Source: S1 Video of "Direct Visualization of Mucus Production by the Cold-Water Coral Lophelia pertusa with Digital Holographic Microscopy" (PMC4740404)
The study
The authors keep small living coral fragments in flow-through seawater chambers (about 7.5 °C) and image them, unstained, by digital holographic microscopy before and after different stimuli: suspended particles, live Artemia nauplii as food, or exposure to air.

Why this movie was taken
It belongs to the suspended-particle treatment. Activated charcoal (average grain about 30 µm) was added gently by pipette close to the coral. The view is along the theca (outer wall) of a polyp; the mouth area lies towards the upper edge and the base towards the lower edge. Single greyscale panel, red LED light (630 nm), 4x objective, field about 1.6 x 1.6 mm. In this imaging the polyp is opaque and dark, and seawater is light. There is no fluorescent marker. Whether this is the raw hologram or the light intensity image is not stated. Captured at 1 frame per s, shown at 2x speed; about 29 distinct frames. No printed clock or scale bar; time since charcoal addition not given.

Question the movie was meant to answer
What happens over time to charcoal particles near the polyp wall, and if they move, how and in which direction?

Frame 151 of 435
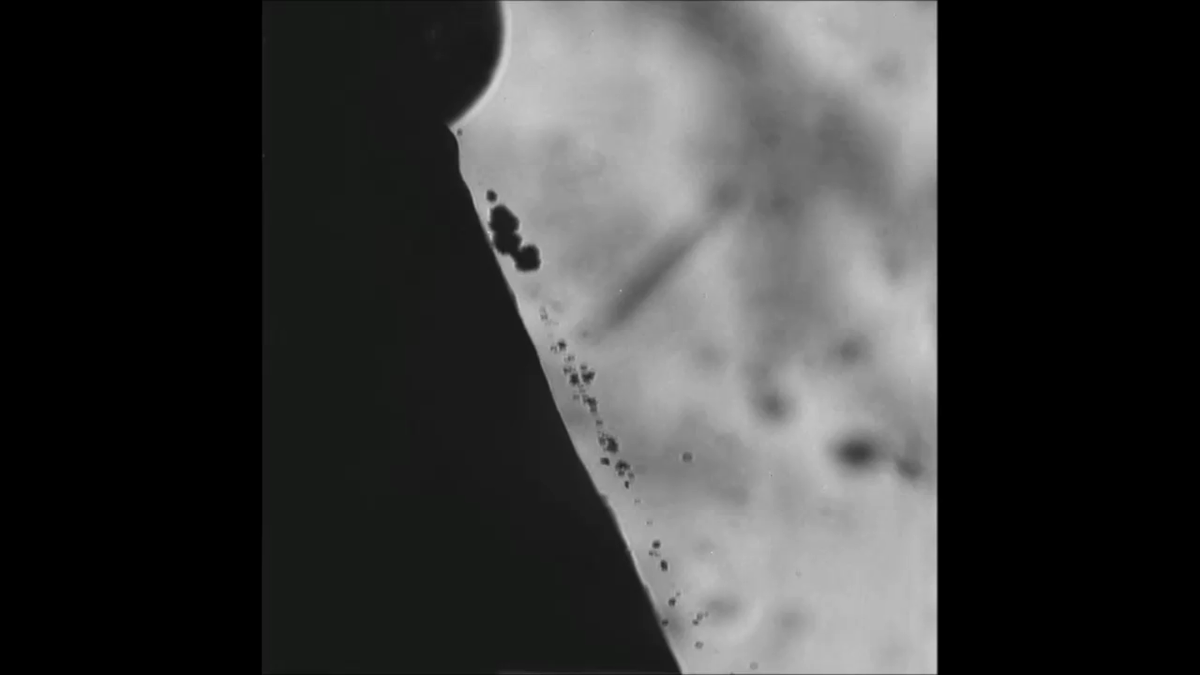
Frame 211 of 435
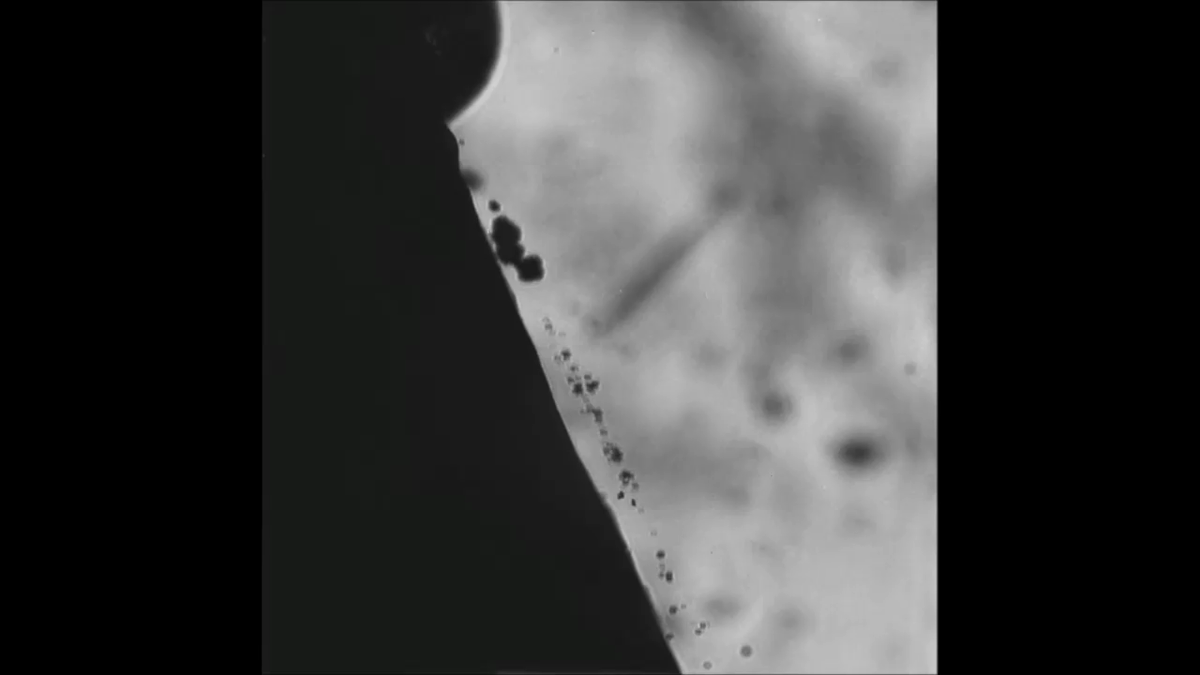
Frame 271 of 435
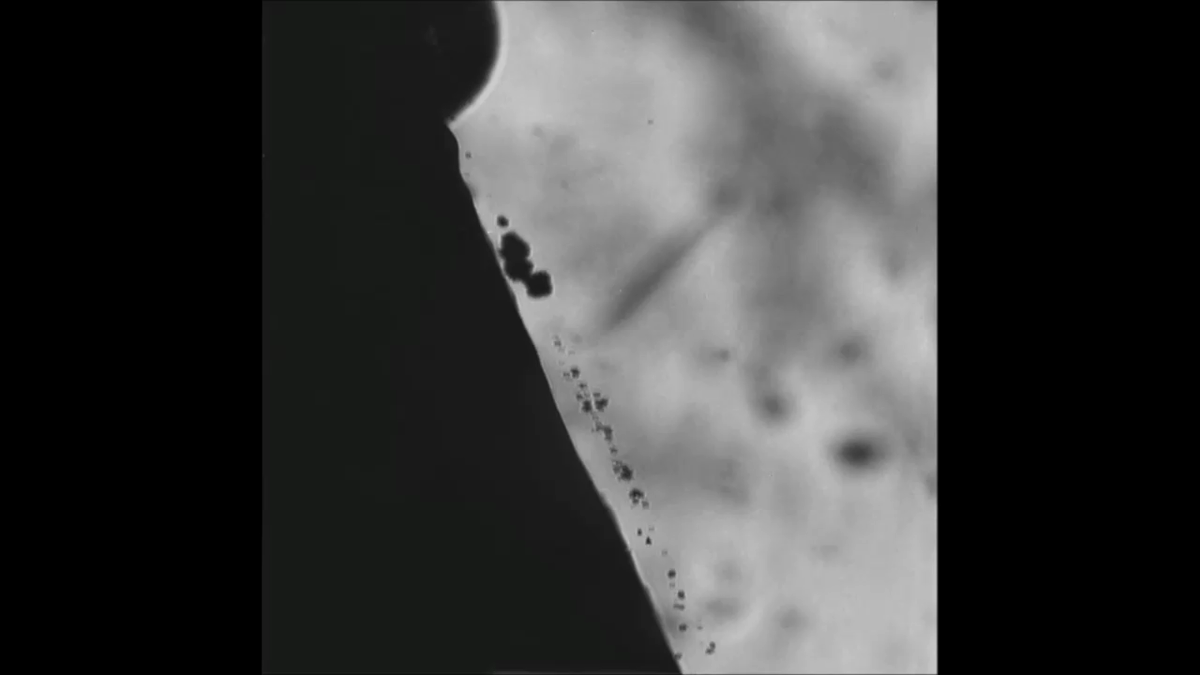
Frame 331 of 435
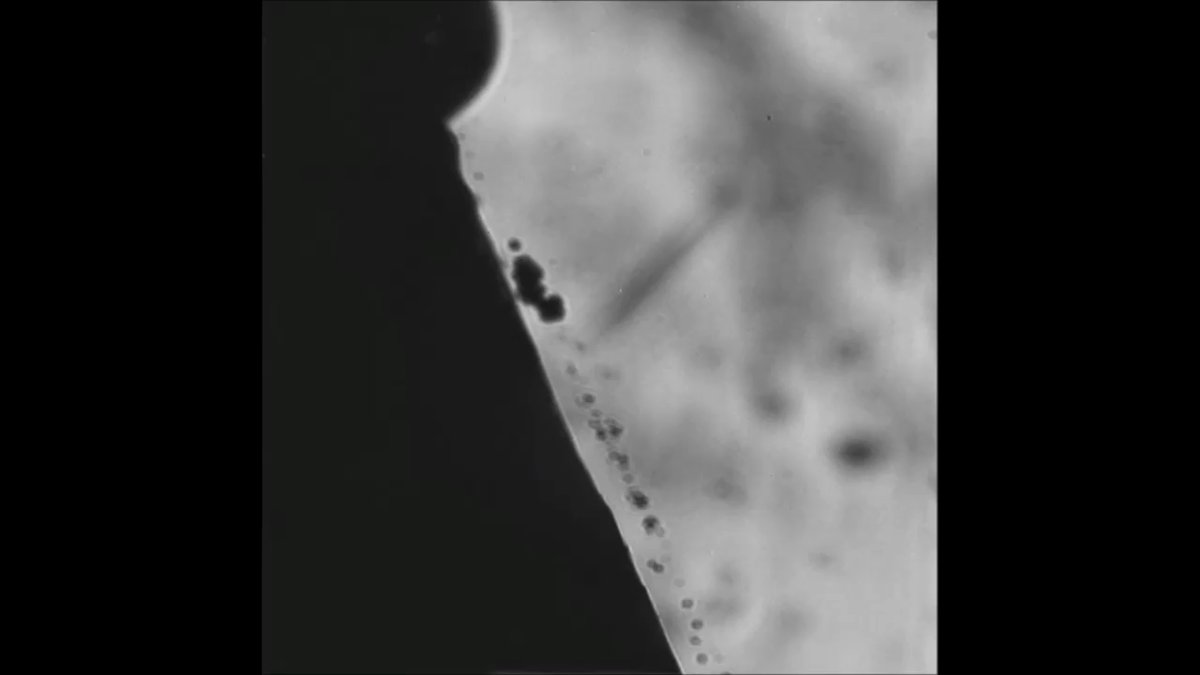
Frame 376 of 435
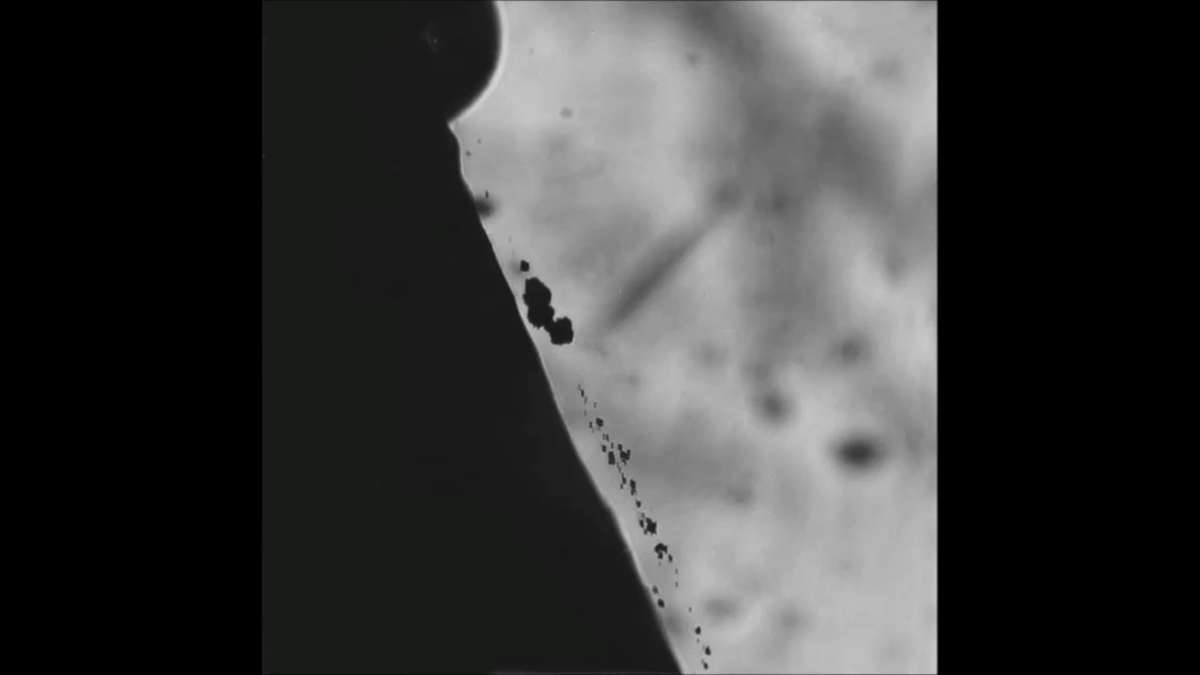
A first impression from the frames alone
An isolated grain keeps step with the clump across apparently clean wall. Seen: the grain at the oral margin has no visible link to the clump, yet it slows and speeds up in the same seconds (shared steps near frames 205, 331 and 376; shared slow spells near 151-181 and 349-361). By my approximate reading of the stills it covers nearly 90% of the clump's distance. Inference: the wall the notes call bare may still carry a continuous transparent moving layer, so the transported unit would be a sheet wider than the visible charcoal strand. Established: coral epidermis generally bears mucus and cilia. A pulse in near-wall water could also move both together.

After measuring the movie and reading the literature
Lone grain keeps step with distant charcoal clump
One charcoal grain about 0.3 mm behind a larger clump on a coral's outer wall speeds up and slows down in the same seconds as the clump; an unseen mucus string is the likeliest link, but pulses in the nearby water are not excluded.

What could not be tested comes first. No plainly free grain could be followed at the same distance from the wall as the lone grain, and no phase image or mucus stain exists for this movie. So the cause of the shared motion is inferred.

What is seen: a clump and a beaded strand of charcoal creep down the outer wall of one Lophelia polyp, and one small grain comes over the rim behind them. Over 17 one-second steps the grain and clump move in time: r 0.96, Spearman 0.98, strongest at zero lag, and r 0.98 without the refocus steps and last step. The wall is still. The grain covers about 83% of the clump's distance, and the gap grows from about 280 to 317 µm.

The likeliest link is an unseen mucus string, at 45%. All three strand patches take the same steps, and in one shared time window displacement rises down the train: 0.82 lone grain, 0.96 satellite, 1.00 clump, then 1.07, 1.14 and 1.29. The lone grain is closer to the wall than the clump, 5-16 against 21-24 px, which could make it slower by shear; but its ratio did not change with distance as that tripled (rho 0.03). In S4, three of three trailing pieces step with a clump across gaps. They hang about 100 px off the wall and close up on the clump, so they show linkage and not stretching.

Water pulses are the main rival, at 35%. In the last three steps, two free grains and two late grains near the rim all follow the clump's order, and free-grain residuals in earlier frames lean the same way (r 0.75, 10 intervals). Against this, one free grain held 43-46 px per second while the clump fell from 18.7 to 2. That grain was far from the wall, so it rules out uneven frame timing better than it rules out near-wall flow. Water could also drive the pulses of a real string.

The reader's wide sheet stands at 15%. A grain at the clump's own wall distance took only half of the two large steps. A still wall grain in S4 is a weak control.

The source paper already reports charcoal strings moving from mouth to base, with mucus invisible to this microscope, moved by turbulence and cilia (Figs 1-3). New here is the measured synchrony of one lone grain and the displacement gradient, in one polyp. It is a new case of a known kind, of modest interest. Faster imaging with neutrally buoyant beads at the same wall distance, or a mucus stain, would decide.

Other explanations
1. Pulsing near-wall water or ciliary flow carries unlinked grains. About 35%. For: at frames 376/391/406 the clump steps 12.9/19.2/5.7; two free grains follow the same order, 57/60/40 and 36/42/26, as do two late grains near the rim: g2 9.0/16.9/5.8, g3 6.3/10.9/6.0. That is 4 of 4 grains, though over three steps only. Free-grain speed residuals in the earlier frames also correlate with the clump (10 intervals, r 0.75, p 0.012; Spearman 0.62, p 0.056). A peristaltic pump feeds the chamber. Against: one free grain, 66-153 px off the wall, stayed at 43-46 px/s as the clump fell from 18.7 to 2 px/s.
2. A wide mucus sheet. About 15%. For: g2, nearer the wall, steps at 0.69-1.03 of the clump. Against: g3, at the clump's wall distance (22-26 px), takes only 0.49 and 0.57 of the two large steps. In S4 one wall grain stays still, but it is a weak control: it lies 15 px from the wall and the string about 100 px.
3. Polyp movement. Under 5% as sole cause. The oral lobe draws back at images 8-10, next to the 18.7 px step, but barely moves during the late burst.
4. Frame timing, drift or focus. Under 2%.

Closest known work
Nearest: PMC4740404 (opened), the source paper. Same: charcoal moves down the theca on strings whose mucus is invisible. New here: second-by-second synchrony of one lone grain with the clump, and displacement rising along the train.
PMC13345036 (opened, passages): in pig airway large particles are static until caught by a mucus strand, then move at its speed or slower. Different tissue.
PMC9473484 (opened, passages): sponge mucus 'highways' carry particles at about 2 µm/s. Different animal.
PMC7200650 (opened, passages): cilia make vortices near coral tissue; bears on the water rival, no strings.
PMC13319206 (opened, passages): ciliary flow in black corals, no mucus induced.
PMC9060506 (search abstract only): elastic mucus strands in cystic fibrosis pigs.

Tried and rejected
My first report said the lone grain and clump lie equally far from the wall; that came from a poor wall line near the notch and is wrong. It also said S4 stretches, which its numbers do not show, and compared displacement ratios over unequal windows, now redone.
Failed trackers: first lone-grain tracker jumped to the wall, replaced; first free-grain linker mixed in strand grains. The S4 free-grain track failed; on retry only three points were reliable, about 10 px/step, too few to use.
Measurements against or neutral: lumps away from the wall do not follow the clump (r -0.14, -0.14, 0.36); one beside the clump does weakly (r 0.73, 0.21 of the distance); a blurred wall lump was unusable. A free grain (B) gave -24/33/74 at the late steps, not the clump's order, but its first step runs upward, so the match is doubtful. An S4 speck is fixed in the image and was ignored as dust.

